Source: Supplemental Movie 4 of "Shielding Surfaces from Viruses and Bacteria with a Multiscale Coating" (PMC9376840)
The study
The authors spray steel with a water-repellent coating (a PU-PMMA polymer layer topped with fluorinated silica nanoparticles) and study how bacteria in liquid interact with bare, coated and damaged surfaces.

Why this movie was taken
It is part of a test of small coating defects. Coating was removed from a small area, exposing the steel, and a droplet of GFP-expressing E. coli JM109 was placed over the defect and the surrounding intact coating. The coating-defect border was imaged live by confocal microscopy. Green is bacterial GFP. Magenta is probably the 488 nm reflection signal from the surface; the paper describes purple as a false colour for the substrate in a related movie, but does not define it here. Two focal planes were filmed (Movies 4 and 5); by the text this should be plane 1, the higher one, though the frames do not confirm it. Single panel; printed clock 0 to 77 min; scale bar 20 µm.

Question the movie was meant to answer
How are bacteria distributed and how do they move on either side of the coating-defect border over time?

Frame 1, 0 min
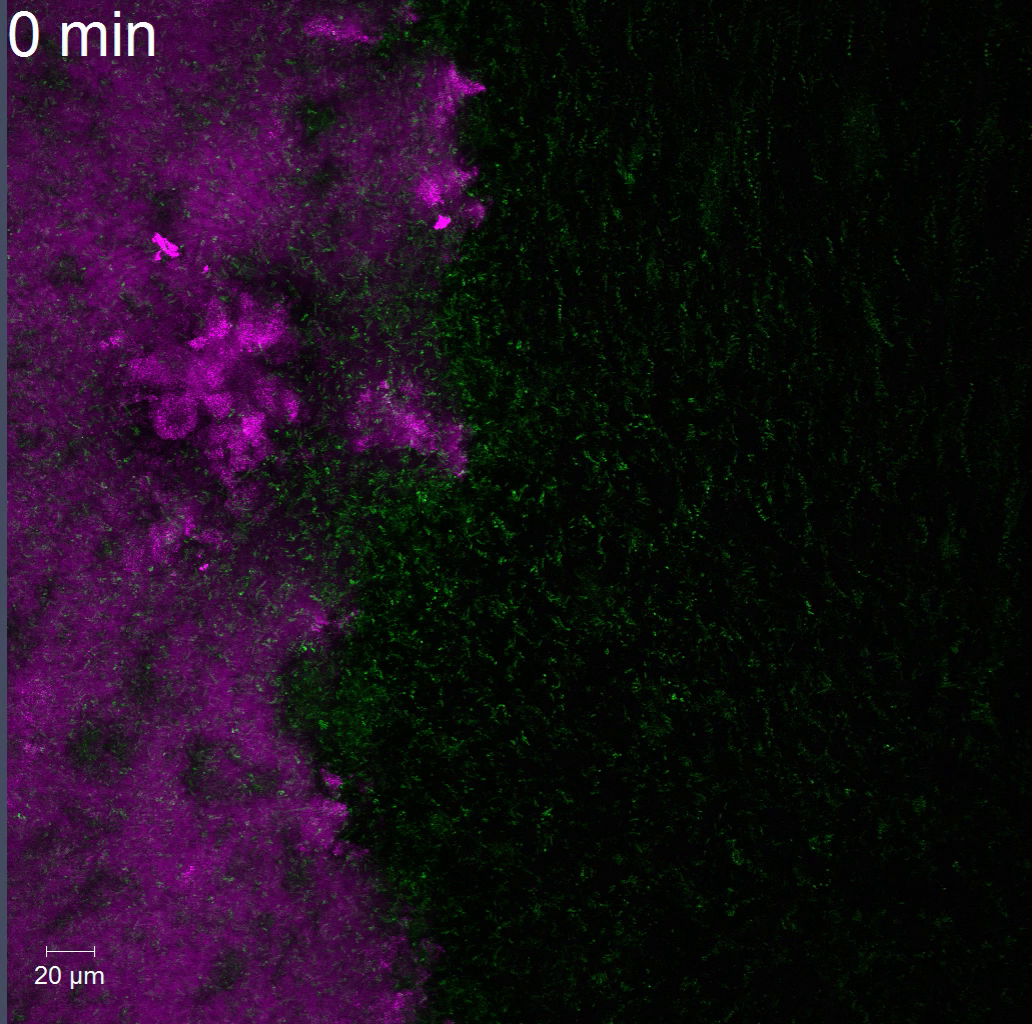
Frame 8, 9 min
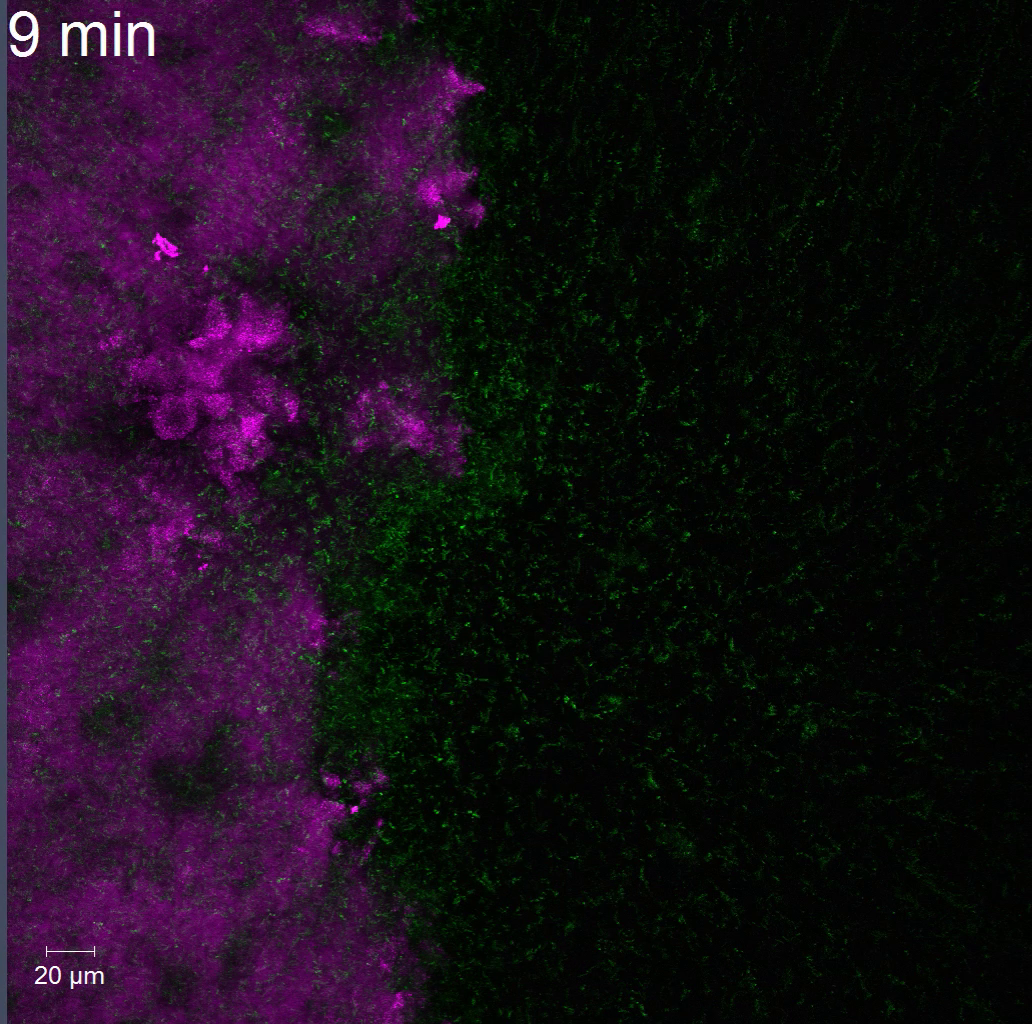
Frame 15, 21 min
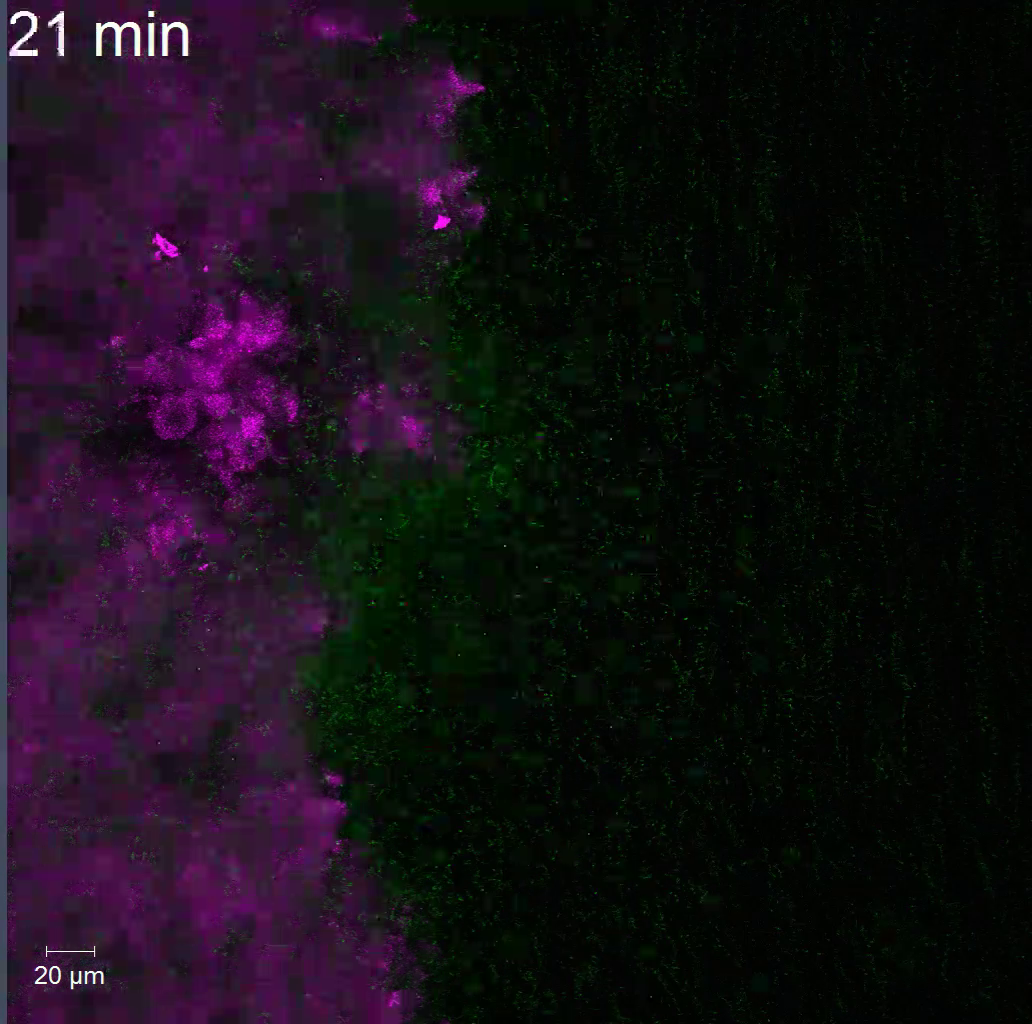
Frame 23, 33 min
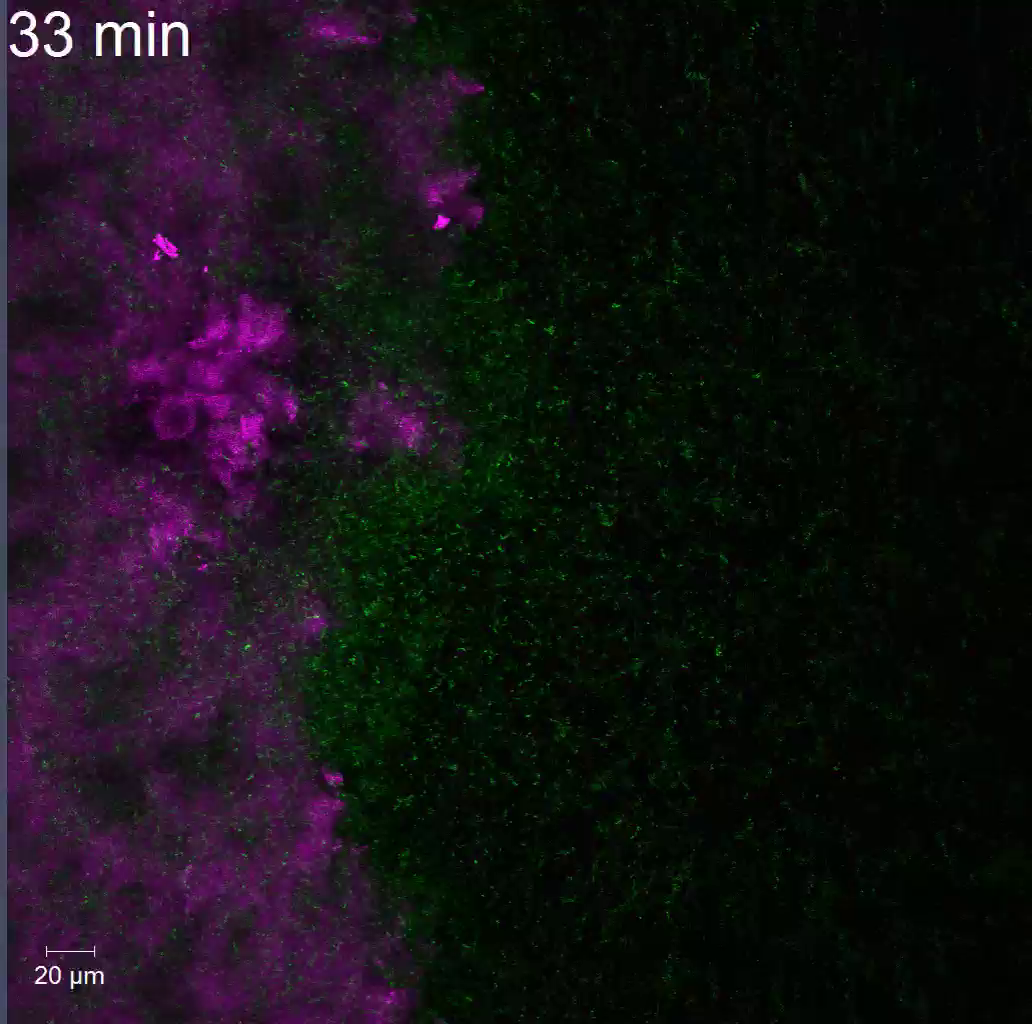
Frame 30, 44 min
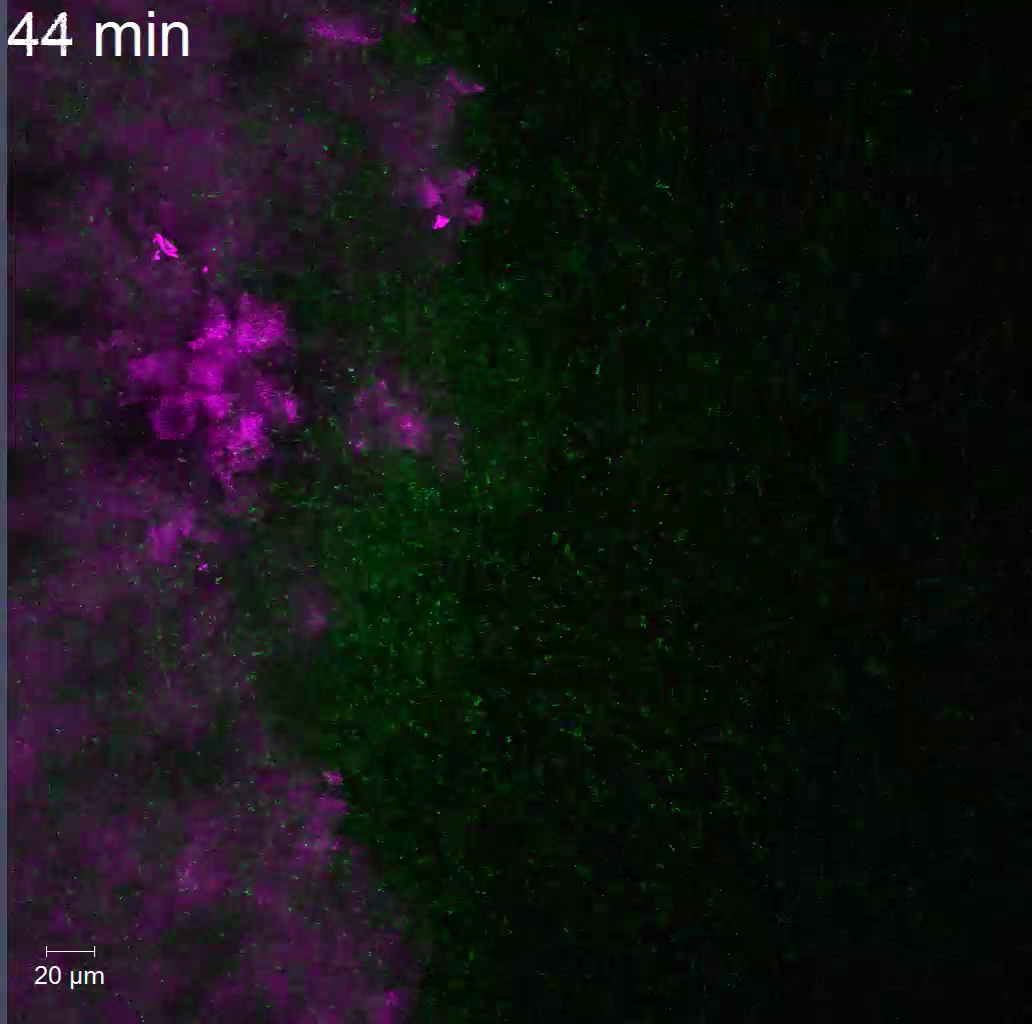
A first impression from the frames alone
Bacteria stay concentrated along the broken coating edge while the liquid farther out keeps changing direction. Seen: GFP cells are densest at the edge at 0 min, and freshly drawn frames at 9, 30, 61 and 77 min still show the gradient. Far trails change from border-parallel to perpendicular, oblique and fanned, while cells near the edge appear mainly as short rods. No compact cluster forms. Known: liquid slows near solid boundaries, and a pinned or partly mobile air-liquid interface can create recirculation. Inference: the edge may hold suspended cells hydrodynamically, raising their contact time with a coating defect before any attachment. Oxygen-seeking is less likely, since JM109 was used as a poorly motile control elsewhere. The optical plane could also cut a denser layer at an angle, giving the same gradient.

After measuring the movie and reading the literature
Bacteria form a standing cloud along damaged coating
In one movie of a scraped patch in a water-repellent coating, bacteria at one focal height stay densest along the broken edge for 77 minutes while the liquid over the hole keeps changing direction; whether the edge gathers cells, or the flat optical slice simply cuts a bacteria-rich layer on a sloping surface, is untested.

The test that would settle the cause, cell density against height above the local boundary, needs the authors' z-stack and could not be run. What follows is a confirmed pattern in one specimen with an untested mechanism.

The pattern is real. In 18 of 18 usable frames, countable bacteria are more frequent at the broken edge than over the far defect, and more frequent than over the deep coating, at three detection thresholds. Its size is less certain: median edge-to-far ratio runs from 3 to 9 with threshold, because far cells are dimmer. The excess over coating is modest, 1.2-1.5 times in mean green. At the strictest threshold the peak sits just outside the edge in 7 of 18 frames, and the band broadens late. Duplicate and stale frames were left out.

The flow description mostly holds. Far trails turn through nearly all directions between frames. They are better aligned than edge cells in 18 of 18 frames in the upper half but only 13 of 18 below. Crowding alone does not remove alignment.

'Stay concentrated' describes the population. After about two minutes, positions just outside the edge are re-occupied slightly above chance in 5 of 6 pairs, and at chance far out; attached cells on Movie 5 steel give 55-61% against 12%. Most cells are therefore exchanged or rearranged, while limited holding close to the edge is not excluded.

The simplest account is geometry. Fig 5a shows the boundary falling by tens of micrometres across the border with bacteria dense just above it; Fig S10 shows a similar layer on intact plastron. One flat plane through such a layer would show an edge maximum without trapping. Movie 5, on the same clock, shows plentiful cells on the steel below the sparse region, and flat counts across it, which argues against uneven illumination. Yet Fig 5a also thins sideways, the deep coating is always below the edge, and fixed geometry does not predict late broadening. A true edge excess remains possible, at about one in five.

The paper describes a floating cloud and plots velocities, but not this gradient or the turning flow. The nearest outside paper opened, PMC11922317, shows evaporative flow concentrating bacteria at droplet rims. What remains new is a measured description at one coating defect, not a mechanism. JM109 was called almost non-motile elsewhere, so carriage by liquid is plausible, but motility was not measured here.

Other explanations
1. True edge enrichment by a slow or recirculating zone (the reader's reading), about 25%. For: weak edge alignment; edge above coating in 18 of 18; small position excess at 20-60 px in 5 of 6 pairs. Against: that excess is only 2-6 percentage points where present, so most cells are replaced or rearranged in about 2 min; alignment contrast fails in 5 of 18 lower-half frames; a steady incompressible eddy does not by itself concentrate passive cells (established knowledge). Missing tests: fast tracking and passive beads.

2. Evaporative or contact-line transport, about 5%. For: known to concentrate cells at droplet rims; Fig S9a shows a small droplet held between dipping lens and sample, with open sides. Against: this border is an internal wetting edge. Evaporation was not measured.

3. Active accumulation at walls or toward oxygen, about 5%. For: air is present in the plastron. Against: JM109 is called almost non-motile; gradient present at 0 min. That paper nevertheless reports JM109 mean velocity near the motile strains, and motility was not measured here.

4. Illumination, detection or codec artefact as main cause, about 5%. Against: in Movie 5 the same blob counter gives 57-67 per 10^4 px, flat across x 560-1010 px, in 4 of 4 frames, and steel reflection is nearly flat. For a partial role: far cells are dimmer and the ratio depends on threshold. Movie 5 tests a different height.

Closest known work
Nearest: PMC9376840 (opened, source), same data; Fig 5a/b show the pattern without naming or measuring it. Left as new: only the counts, their persistence through 77 min, turning trail direction and turnover.
PMC11922317 (opened, passages): nearest outside paper; evaporation-driven flow concentrates bacteria at a droplet's periphery and raises contacts. Same idea that flow sets local cell density; differs in agar, outer rim and deposited cells, not suspended cells at a plastron defect.
PMC8397335 (opened, passages): confocal tracers show directional flow along superhydrophobic air-water interfaces heated by 488 nm light; no bacteria or defect, deliberate heating.
PMC8755817 (opened, passages): JM109 as almost non-motile control, with residence time in a layer; no coating.
PMC9536018 and PMC6494804 (abstract openings only): Marangoni ring; vortices near a droplet contact line.
Seven searches run; two on plastron or defect adhesion and others on droplets, walls and JM109. None returned this configuration, but they cover PMC titles and abstracts only.

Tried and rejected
Illumination as main cause: blob counts on Movie 5 steel are flat in x in 4 of 4 frames. Crowding as sole cause of low edge alignment: superposition control kept alignment. Long holding of most cells: not supported outside the immediate edge, though a small excess exists in 5 of 6 pairs. Weak edge streaming everywhere: fails in 5 of 18 frames in the lower half. Edge bin always densest: false at the strict threshold (11 of 18). Late repeats over coating (20-23%) not used, since stale compressed blocks may repeat. Flow speed from dotted trails not attempted: scan timing unknown. Fig 5d velocities not used as flow speed: its points are about 0.5 min apart, the movie's about 2.3 min.

